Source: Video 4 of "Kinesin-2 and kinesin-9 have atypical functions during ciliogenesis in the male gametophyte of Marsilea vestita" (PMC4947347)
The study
The authors use RNAi to silence one kinesin-2 (MvKinesin-2) or one of two kinesin-9 genes in male gametophytes of the water fern Marsilea vestita, and examine sperm formation, cilia and swimming. Dry microspores put in water normally release 32 corkscrew-shaped spermatozoids, each with about 140 cilia, after about 11 h.

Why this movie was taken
It shows live cells from microspores treated with MvKinesin-2 double-stranded RNA from the time of hydration, viewed at about 11 h in culture medium in a shallow coverslip-bottomed dish. Single-panel differential interference contrast (DIC), greyscale, no fluorescent marker. 640 x 480 pixels; no scale bar. The printed clock runs from 16:30:43.1 to 16:31:02.4, about 19 s over 483 frames (about 25 frames per second; the methods state 30). It is a time of day, not time since hydration. No structures are labelled in the frames.

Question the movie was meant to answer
What are the size and shape of the treated cells, how are their cilia arranged, and how, if at all, do the cells move?

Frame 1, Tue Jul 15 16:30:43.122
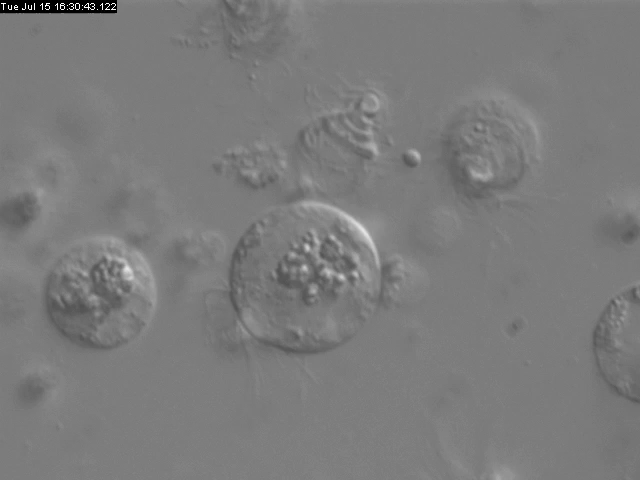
The system is the sperm-forming stage of the *Marsilea* male gametophyte. After hydration, the microspore normally divides rapidly into spermatids and a few sterile cells. Each spermatid then builds basal bodies de novo from a blepharoplast, spreads them along a coiling microtubule ribbon, and elongates its nucleus along that spiral. Cilia grow from the coil and drive swimming. In many other organisms kinesin-2 is the motor that carries building material outward along growing cilia, so silencing it tests whether these sperm need it for ciliogenesis, or for earlier steps such as division and shaping.

At about 11 h, cells lie outside the spore wall, but they differ strikingly in form. One has built a recognisable coil, its stacked gyres fringed by fine filaments that are almost certainly cilia, so some coiling and ciliary assembly occurred after treatment. A rounder neighbour shows curved ridges and peripheral filaments, perhaps an incompletely extended coil. The largest cell is a smooth sphere with clustered granules, probably starch-bearing plastids, and no clear coil in this focal plane. Filaments below it may be its own cilia or those of a cell behind. Failed division, osmotic swelling or a sterile-cell origin could each explain its size. Beating cannot be judged from one frame.

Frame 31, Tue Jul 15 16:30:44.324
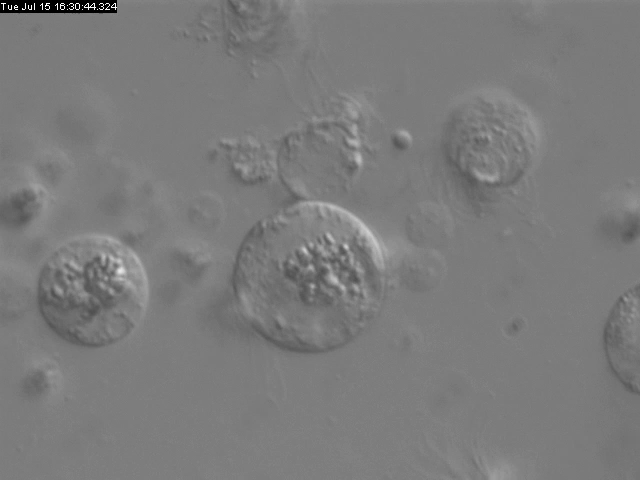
The large sphere is already turning in place. Over 1.2 s its plastid-like cluster and peripheral organelles rotate together by roughly 15–20° while its centre barely shifts, so a torque acts on it, most likely from cilia. Ridges on the rounder neighbour also travel round that cell's centre in the same sense, at about 20° per second, which suggests it too is spinning. Neither these cells nor the coiled cell makes swimming progress. Focus moves during the interval, so most other changes in shape are different depths of the same cells.

Those depths clarify how the cells are built. The coiled cell carries a rounded, thin-edged body behind its gyres, touching the large sphere. Normal *Marsilea* sperm also carry a round cytoplasmic vesicle, so this alone is not a defect. The rounder neighbour looks smooth at one depth, but at another has curved ridges and peripheral filaments, consistent with a ciliated coil wrapped around a round body. The large sphere briefly shows oblique ridges near one edge, possibly part of a similar band, which makes a sterile-cell origin less certain.

At the edge of the field, a cell still mostly out of view carries long cilia that swing from a curved bundle to a more upright one, but beating cannot be separated from refocusing here.

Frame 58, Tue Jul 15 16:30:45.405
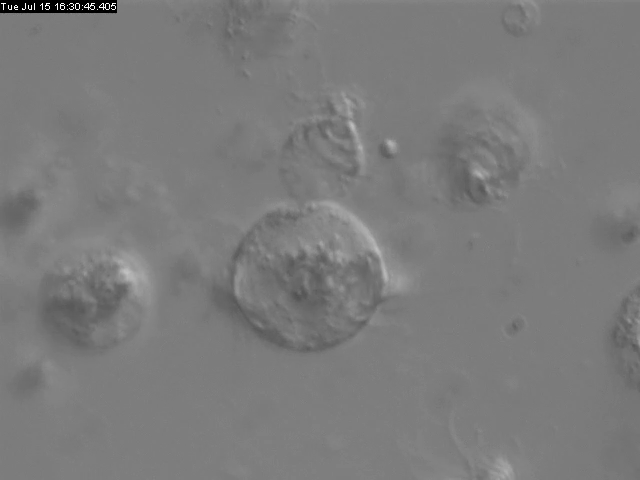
Two of the sperm cells keep turning without swimming. In 1.1 s the large sphere rotates roughly another 15–20° in the same sense, its contents moving together, and the ridges of the rounder neighbour keep travelling round its centre at a somewhat faster rate. Their centres, like the coiled cell, hold station while the focus sweeps through them. If cilia supply this torque, their beat is too weak or too poorly directed to propel the cells.

The coiled cell now shows several curved gyres lying against one side of a thin-edged, rounded body. Coil and cytoplasm thus remain packed together, consistent with incomplete elongation, although a normal vesicle remains possible. The rounder neighbour again passes from nearly smooth to strongly ridged with depth, supporting a coil confined to one part of a round cell.

The large sphere and another spherical cell both hold clustered granules, probably plastids, so this form is not unique to one cell. The large sphere's flank bears a tuft-like projection that may be cilia. At the edge of the field, a bright tip, probably a cell's coil end, carries several long, curved filaments that look like cilia, suggesting that some axonemes grew despite the treatment.

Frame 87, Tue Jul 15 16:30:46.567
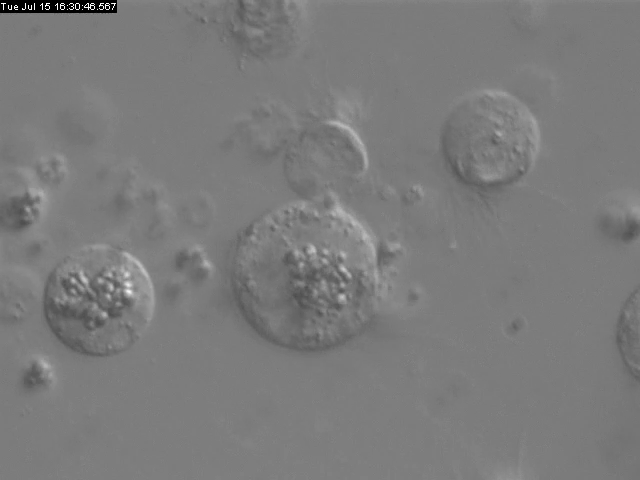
The large sphere goes on rotating, roughly 15–20° further in 1.2 s, and its flank projection now moves round the margin with its plastid cluster, so projection and cytoplasm turn as one cell. Its centre stays put. Cilia are therefore probably beating somewhere on it. A small particle beside the coiled cell also moves toward the large sphere, then curves outward within about half a second. That is more directed than Brownian jiggling and suggests local stirring, although the particle could be a motile bacterium. Filaments at the coiled cell's tip splay differently over the same interval, but focus is changing too.

The new depth shows cytoplasm that has not been pared away. Both granular spheres hold tight clusters of refractile bodies, probably starch-bearing plastids, and the larger has small organelles lining its periphery. In normal sperm such plastids belong in the cytoplasmic vesicle. The rounder neighbour is a full sphere here, with fine cilia fanning from one side, so its ridged coil caps a round body.

The large sphere's flank projection, earlier called tuft-like, resolves as a blunt extension of the cell, perhaps a protruding coil end.

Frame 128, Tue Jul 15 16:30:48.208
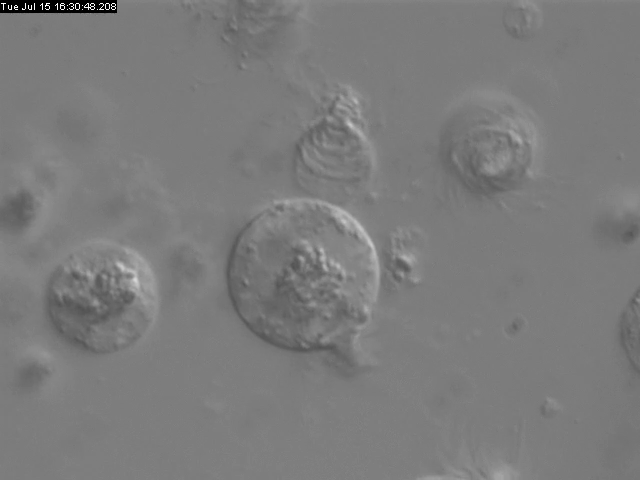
The large sphere turns steadily, about 25–30° in 1.6 s, carrying its flank projection and plastid cluster with it, while its centre moves only slightly. The rounder neighbour also keeps rotating about its centre. Neither advances, so torque is being produced without useful thrust.

The focus sweeps through the cells and back, and the plane reached now gives the best view yet of the coils. The coiled cell carries several stacked gyres that narrow to a tight, beaded tip and widen over its rounded body, so a multi-turn, tapering coil formed despite the treatment. The rounder neighbour shows nested rings with cilia fringing its edge, which suggests a coil viewed along its axis; its rotation is then a spin about the coil axis. I earlier read this cell as unelongated, but from end-on its extension cannot be judged.

The large sphere's lower projection is continuous with its margin and flares outward, probably a protruding coil end, ciliary bundle or membrane bleb. At the edge of the field, a pair of long cilia on another cell's coil swings smoothly from sideways to nearly upright over about half a second, so some cilia probably move, though slowly and partly through refocusing. Granule clusters also lie free between cells, probably plastids from shed vesicles or burst cells.

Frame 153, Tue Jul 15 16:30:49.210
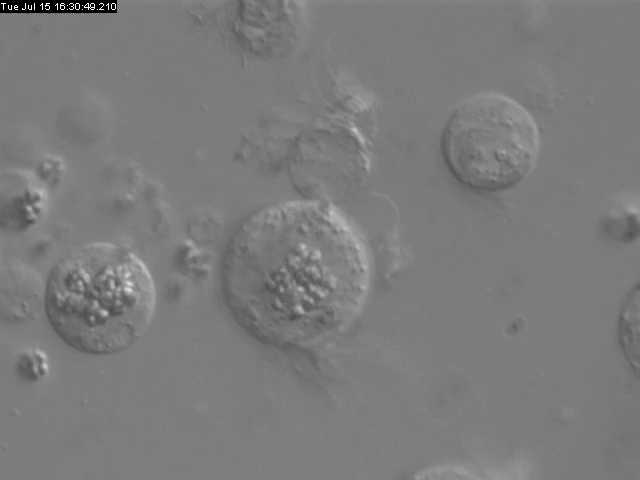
The large sphere keeps turning, about 10–15° in 1.0 s. Its flared projection swings downward partly because the whole cell carries it round; any extra bending could be ciliary motion or refocusing. Filaments trailing from the rounder neighbour change from splayed to curved while that cell spins about its own centre at about 30° per second, so its cilia are probably active.

A further cell is rising into the field. Its smooth, rounded margin appears beneath a bright, cilia-fringed tip, and that tip lies on the side toward which the cell is heading, so it may be swimming coil-first.

As the focus changes, fine filaments fan out from the base of the large sphere's projection. This favours the sphere being a ciliated spermatid, possibly one that failed to divide, over a sterile cell. Its plastid-like granules sit as a compact cluster inside the rounded cytoplasm, like those in the other granular sphere. The coiled cell's gyres give way to a thin-edged round body, confirming that its coil lies over retained cytoplasm or a vesicle. A long, curved strand beside it, perhaps a cilium, holds its shape for about 0.3 s, so not every filament is visibly beating.

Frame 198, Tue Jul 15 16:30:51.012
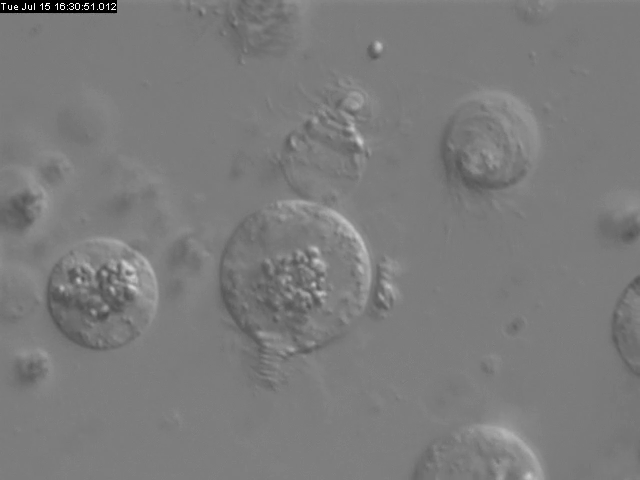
The large sphere proves to be a sperm cell that built a coil without shedding or reshaping most of its cytoplasm. Its projection resolves into a short, tapering stack of evenly spaced ridges, most likely narrow gyres, continuous with the cell margin. This replaces my bleb reading. The sphere is about 1.5 times as wide as the ridged neighbour, roughly four times the volume if both are spheres. Missed divisions would fit, as would swelling or an oversized cytoplasmic vesicle.

Stack and plastid cluster rotate together by about 30° in 1.8 s, so the whole cell is turning in place, probably driven by its off-centre cilia. A clump of granules beside the adjacent flank is dragged the same way more slowly. The round neighbour also spins without advancing: features on its surface travel roughly 55° round its centre, and cilia at its edge splay differently from moment to moment.

The lower cell makes the clearest translation so far, moving about 0.4 of its diameter with its hazy, cilia-bearing tip leading. That fits weak coil-first swimming, although a current could contribute. The coiled cell stays near the sphere.

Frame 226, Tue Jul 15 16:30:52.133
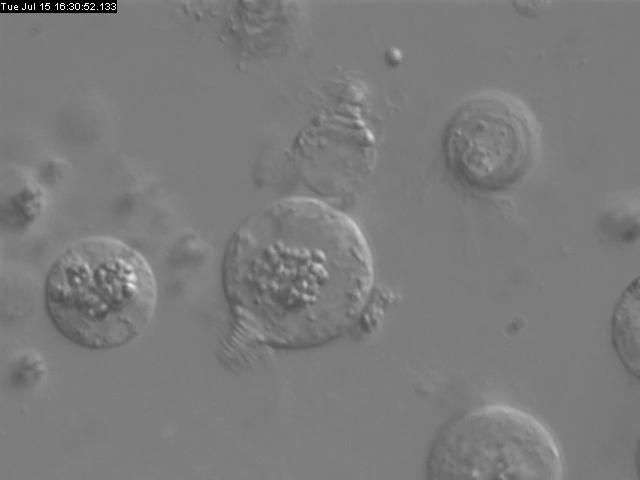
The large sphere turns slightly faster, about 20–25° in 1.1 s, with its coil-like stack and plastid cluster moving as one and its centre barely shifting. The granule clump on the opposite flank follows in the same direction. Refocusing would not carry all of them around together. Cilia on the off-centre coil are probably supplying torque but little net thrust for so much cytoplasm. The round neighbour spins the same way at a similar rate.

The surrounding fluid is moving too. A small particle glides steadily between the large sphere and the lower cell, covering about half the sphere's diameter and following the sphere's turning surface, and the coiled cell and a nearby bead shift in the same rotational sense.

The lower cell moves against that flow, by roughly a fifth of its diameter, so the sphere's swirl alone does not explain it. Weak self-propulsion is likely, though its cilia are not resolved in this plane. The other granular sphere neither moves nor turns, its plastid-like cluster nearly unchanged, so the motion is not whole-dish drift or an effect of focus. Cilia in this treated group therefore probably generate force, without effective swimming.

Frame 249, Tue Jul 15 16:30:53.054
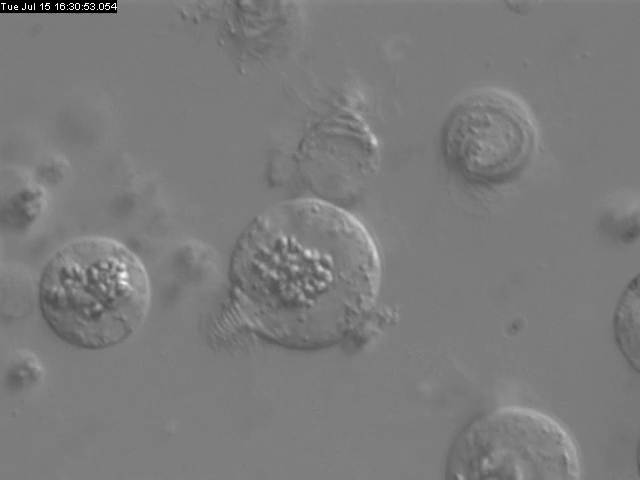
The large sphere keeps turning at a steady rate, which strengthens the case for sustained ciliary torque. Its coil-like stack and plastid cluster travel about another 15–20° the same way round in 0.9 s, with the granule clump on the opposite flank following. Its centre moves only about 4% of a diameter, away from the stack.

The other granular sphere, which I called still, now creeps in the opposite direction, away from the turning cell. Cilia on the stack could be pushing fluid outward between the two and recoiling their own cell slightly, but the shifts are small and no beat is resolved. The lower cell continues its earlier course, covering about an eighth of its diameter. The free particle near it, which had been gliding the other way, stops and drifts back in the lower cell's direction, so a local current may now help carry the cell.

The rounder neighbour shows a broad curved band around granular cytoplasm, with peripheral cilia that lie less splayed. It spins in place at about 30° per second without travelling, so its coil and cilia yield rotation but not swimming here.

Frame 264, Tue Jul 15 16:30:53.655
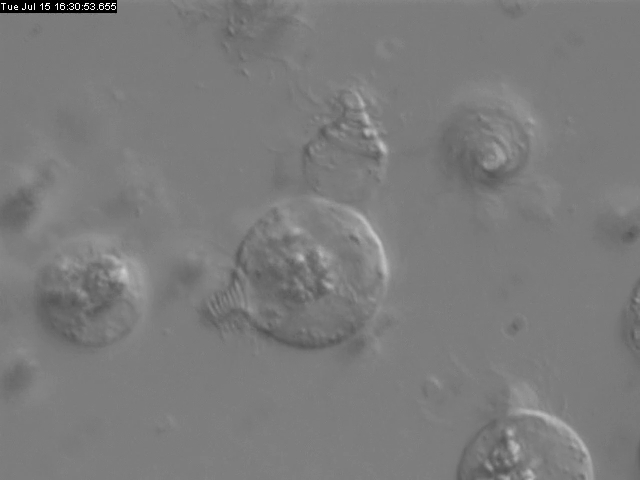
The sperm cells have built tapering coils despite the treatment, but these still sit on bulky round cytoplasm. In the plane now reached, the coiled cell carries several gyres stacked into a cone on a thin-edged sphere. The rounder neighbour shows rings nested around a bright apex, strongly supporting my earlier reading of a coil seen end-on. The large sphere's projection is a sharply ridged stack with a flared end, more clearly part of that cell, although its coil is small for so much cytoplasm.

The large sphere keeps turning the same way: its stack and contents travel roughly another 13–15° in 0.6 s, as fast as before or slightly faster. Its centre shifts only about 4–5% of a diameter away from the stack, consistent with ciliary torque and little thrust.

The lower cell glides on by about a tenth of its diameter. A free particle between it and the large sphere drifts the same way, more slowly, so a shared current could account for part of the glide and weak self-propulsion for the rest. Fine filaments and a hazy projection at the lower cell's upper margin may be its cilia and coil, but no beat is resolved.

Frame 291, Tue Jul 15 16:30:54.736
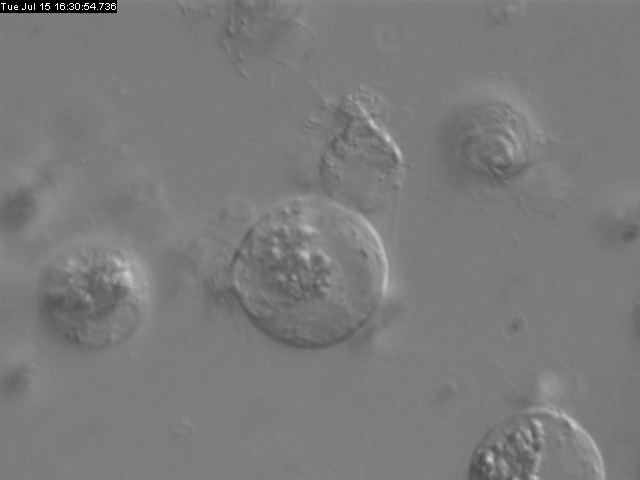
The large sphere's turning is not as steady as I thought. It rotates about 13–15° further the same way, mostly in the first half second, and then slows to under half its earlier rate; its coil-bearing projection and contents follow the same course. Its centre barely shifts. Ciliary torque may be fluctuating, or contact with the coiled cell may be resisting it, but no beat is resolved.

The coiled cell slides about a fifth to a quarter of its width along the sphere in the same rotational sense and keeps moving after the sphere slows, so it is not simply being carried. Its own cilia probably contribute. This plane shows its conical coil capping a round, thin-edged body lined with small granules. Normal sperm also carry a vesicle behind the coil, so this arrangement alone is not a failure to shed cytoplasm.

The lower cell glides on by about a tenth of its diameter, and weak self-propulsion or a slow current could explain it. Its probable plastids are packed into one side of the cytoplasm, so organelles can still segregate. The end-on coil's cilia fan differently, yet that cell stays in place.

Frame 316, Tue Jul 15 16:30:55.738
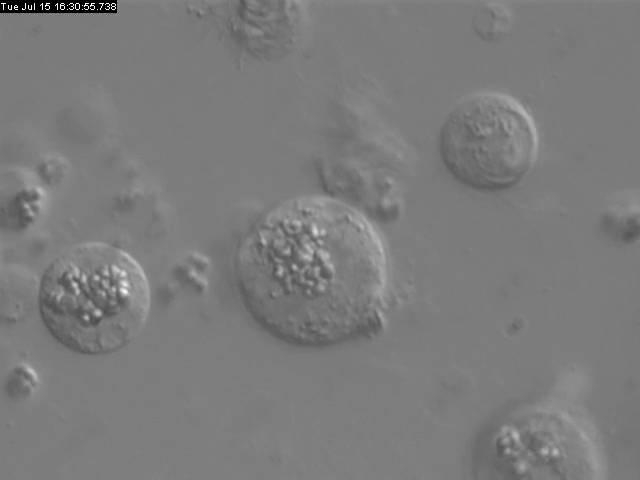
Cilia on the round neighbour are very probably beating, with better evidence than before. For the first half second its end-on coil stays nearly in focus, yet some cilia swing smoothly round by more than 20° in about 0.3 s, in the same sense as the cell has been spinning, while others beside them keep their direction. That is more than passive carriage by the cell, though no full stroke is seen. The cell itself goes nowhere. As the focus then moves through it, the coil gives way to a smooth sphere with a curved internal band, confirming that motile cilia cap retained round cytoplasm.

The large sphere turns slowly at first, then speeds up again, covering about 10° in all, so its torque fluctuates without being lost. A ridged, pointed projection continuous with its margin comes into focus on the flank where the granule clump had been. That clump had stopped following the turning cell, so the two are probably different things. The projection may be another part of the coil or a second coil. A second coil would fit missed division, but one band wrapping the cell is equally possible.

The lower cell shifts by only about a tenth of its diameter. A further cell beyond the coiled one shows stacked ridges, so coil formation is not rare in this group.

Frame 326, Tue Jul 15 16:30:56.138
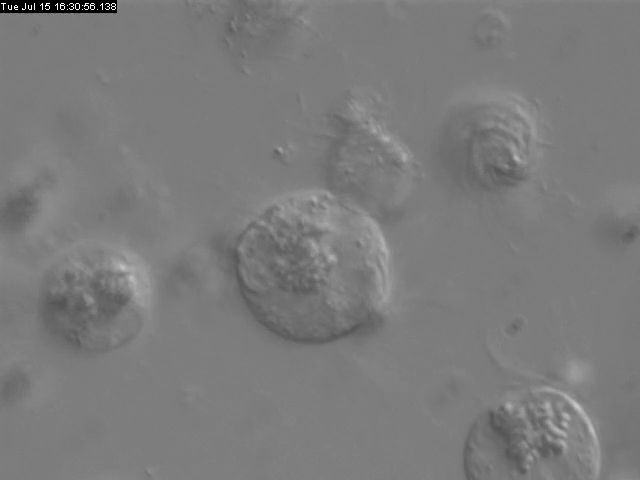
The large sphere has probably built more coil than I credited. It is turning at about 20° per second again, and as focus sweeps through it the pointed projection fades, and two or three parallel curved ridges appear along the margin beside it, with another ridged fold on the opposite flank. The projection is therefore probably the exposed end of a band wrapped around the cell, which corrects my earlier view that its coil was small for its cytoplasm. Two separate coils remain possible.

The other two coils again cap round bodies. The coiled cell's cilia fan from its narrow tip, on the side away from the sphere, and the round neighbour's nested turns lie off-centre. Neither advances, so ciliated coils are present without swimming.

The lower cell appears to shift by about a tenth of its diameter, although refocusing blurs the distance. A long, curved filament near its margin, probably a cilium, barely changes over 0.2 s, so any propulsion must come from elsewhere.

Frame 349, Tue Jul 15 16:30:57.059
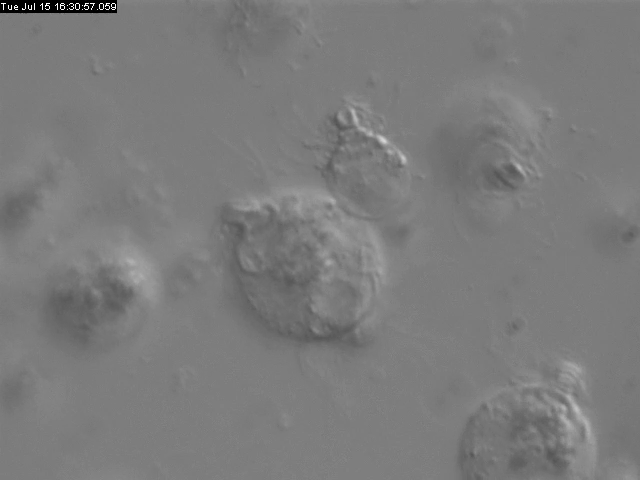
The large sphere keeps turning at its restored rate. Its ridged flank projection and the structure on the opposite margin each travel roughly 15–20° in the original rotational sense over about 0.9 s, so both belong to the cell. Turning that slows and recovers fits fluctuating ciliary torque, though no beat is resolved. A smooth, rounded clear area appears in its cytoplasm, perhaps a vacuole.

The lower cell is now very probably a spermatid too: the hazy projection at its margin sharpens into a short stack of fine ridges, the tip of a coil jutting from a cell still full of plastid-like granules. The curved filament beside it, which I said barely changed, reappears with a different course, so it may move, but refocusing could explain this. The cell itself makes almost no headway.

The coiled cell shows its beaded coil and splayed cilia confined to one face of a thin-edged sphere. Coils and cilia thus recur across the group, attached to bulky bodies that they move only weakly.

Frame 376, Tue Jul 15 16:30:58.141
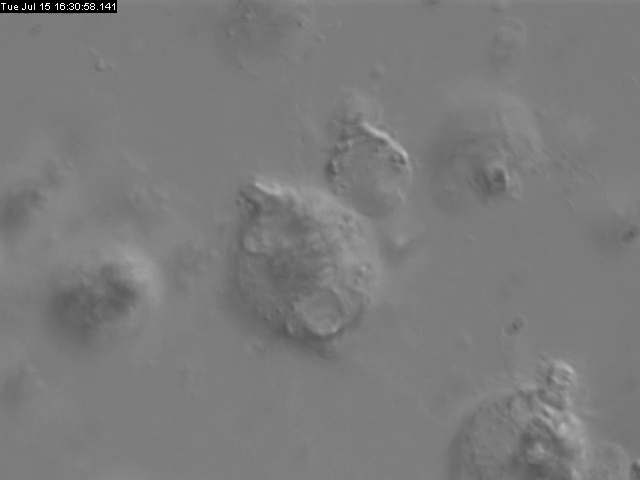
The large sphere turns as one body, so the torque is carrying its whole contents and not just sliding a surface coil around it. Over 1.1 s its ridged projection, a small clear pocket beside it and the larger vacuole-like area near the opposite margin all rotate about 20° in the original sense, while the centre barely shifts. Cilia on the coil are the likeliest source, though no beat is resolved. As the focus changes, a row of short, parallel ridges appears across the cell's middle, supporting a band wrapped around it, although aligned organelles could look similar.

The lower cell's coil sharpens into a narrow stack on a short neck, firmly joined to its plastid-packed body. Cell and coil shift together by nearly a tenth of a diameter, mostly in the last 0.4 s. That fits intermittent, weak self-propulsion, although a current could move them as well.

The coiled cell stays in place, its coil edge lying like a cap on a granule-lined sphere.

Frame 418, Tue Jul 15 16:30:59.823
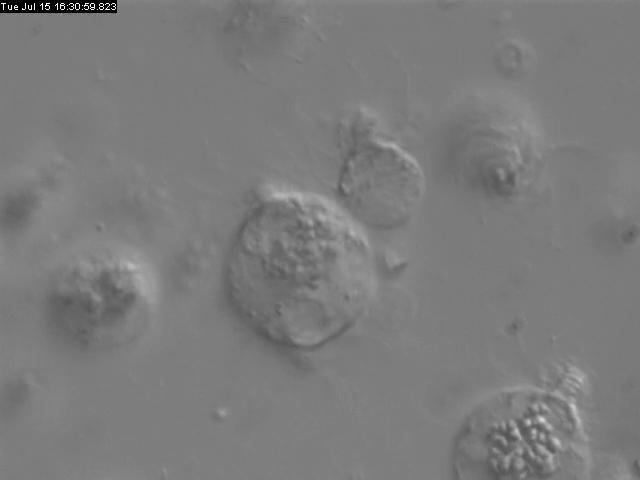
The large sphere nearly stalls. It rotates only about 8° in 1.7 s, a quarter of its last rate, most of that at the end, with its coil-bearing projection and vacuole-like area still moving together. Ciliary torque therefore fluctuates, or contact holds the cell back; no beat is resolved.

The vacuole-like area gains structure as the focus passes: nested arcs appear inside it, next to the pointed marginal projection. They resemble coil turns seen end-on, well away from the first ridged stack. A second coil in one undivided cell would fit, but folds of a vacuole or another stretch of one long coil could look the same. The ridges across the cell's middle now resolve into rows of granules, probably plastids, so they no longer support a wrapped band there.

The coiled cell slides about a fifth of its width along the sphere in the rotational sense, with its bulky body roughly leading; its own cilia or the sphere's swirl could drive this.

The lower cell's coil resolves into several regular gyres beside densely packed plastids, yet it barely advances. The end-on coil carries a long, arched cilium without swimming. Coil patterning and some ciliary growth thus survived; cell size and effective propulsion look more affected.

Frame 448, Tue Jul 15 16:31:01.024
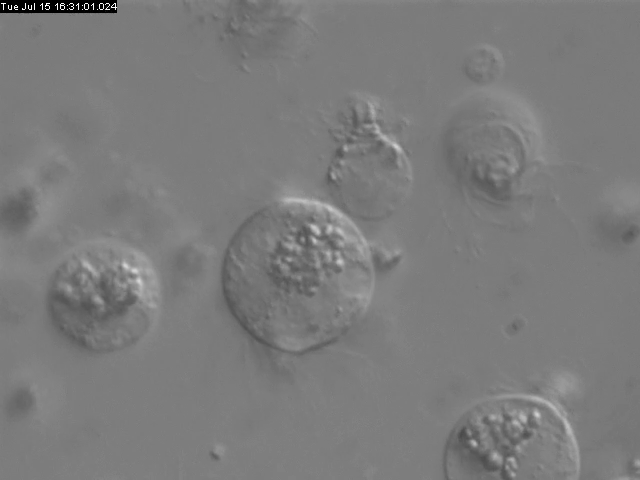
The treated cells stir the fluid more than they swim through it. The large sphere has recovered from its near-stall and turns about 15–18° the same way, with little net travel. A free particle below it glides steadily away, by about a quarter of the sphere's diameter in 1.2 s. Fine cilia fan from the sphere's lower margin toward the moving particle, so local ciliary flow is the likeliest driver.

The coiled cell shifts about a sixth of its width, now coil-first and against the sphere's rotation. This weakens the swirl explanation for its motion and favours its own cilia. In profile, its stacked gyres form a narrow neck, bristling with filaments, above a round body. Untreated sperm have a similar outline, a narrow coil with a round vesicle behind it, so this cell's basic plan is not obviously disturbed.

The end-on coil bears several long, separate cilia reaching well beyond its body. Substantial ciliary elongation therefore occurred despite the treatment, perhaps through residual kinesin-2 or another route.

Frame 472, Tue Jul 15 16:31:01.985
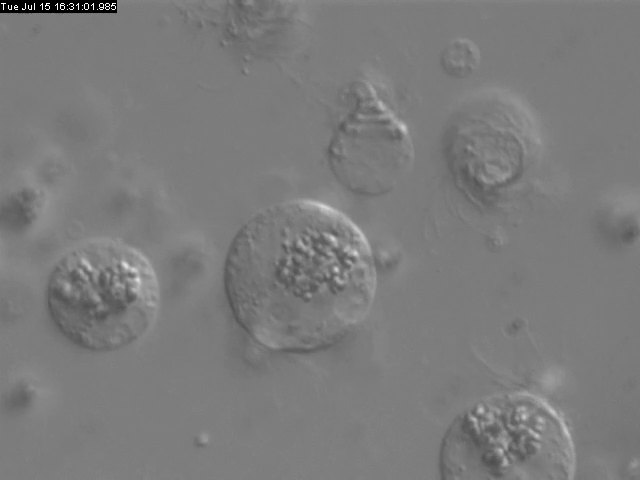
The coiled cell makes its clearest headway. It moves coil-first away from the large sphere by roughly a quarter of its width in 1 s, opening a gap between them, while the other granular sphere holds still. Its own cilia are probably pulling the round body behind the coil, weakly, although no beat is resolved. Several evenly stacked gyres taper to the tip, so coil patterning is good here. The end-on cell does not travel but spins about its coil axis at about 20° per second.

The large sphere turns about 20–25° the same way, among its fastest rates, carrying its plastid cluster and vacuole-like area with it, without net travel. A particle below circles with it at nearly constant distance, so it now looks swept around by rotation rather than driven outward. A small body at the sphere's flank stays put, so it is not attached to the turning cell.

The lower cell, whose cilia were in doubt, shows several long ones fanning from its upper margin beside its coil tip. It advances very little, so cilia of considerable length coexist with ineffective propulsion.

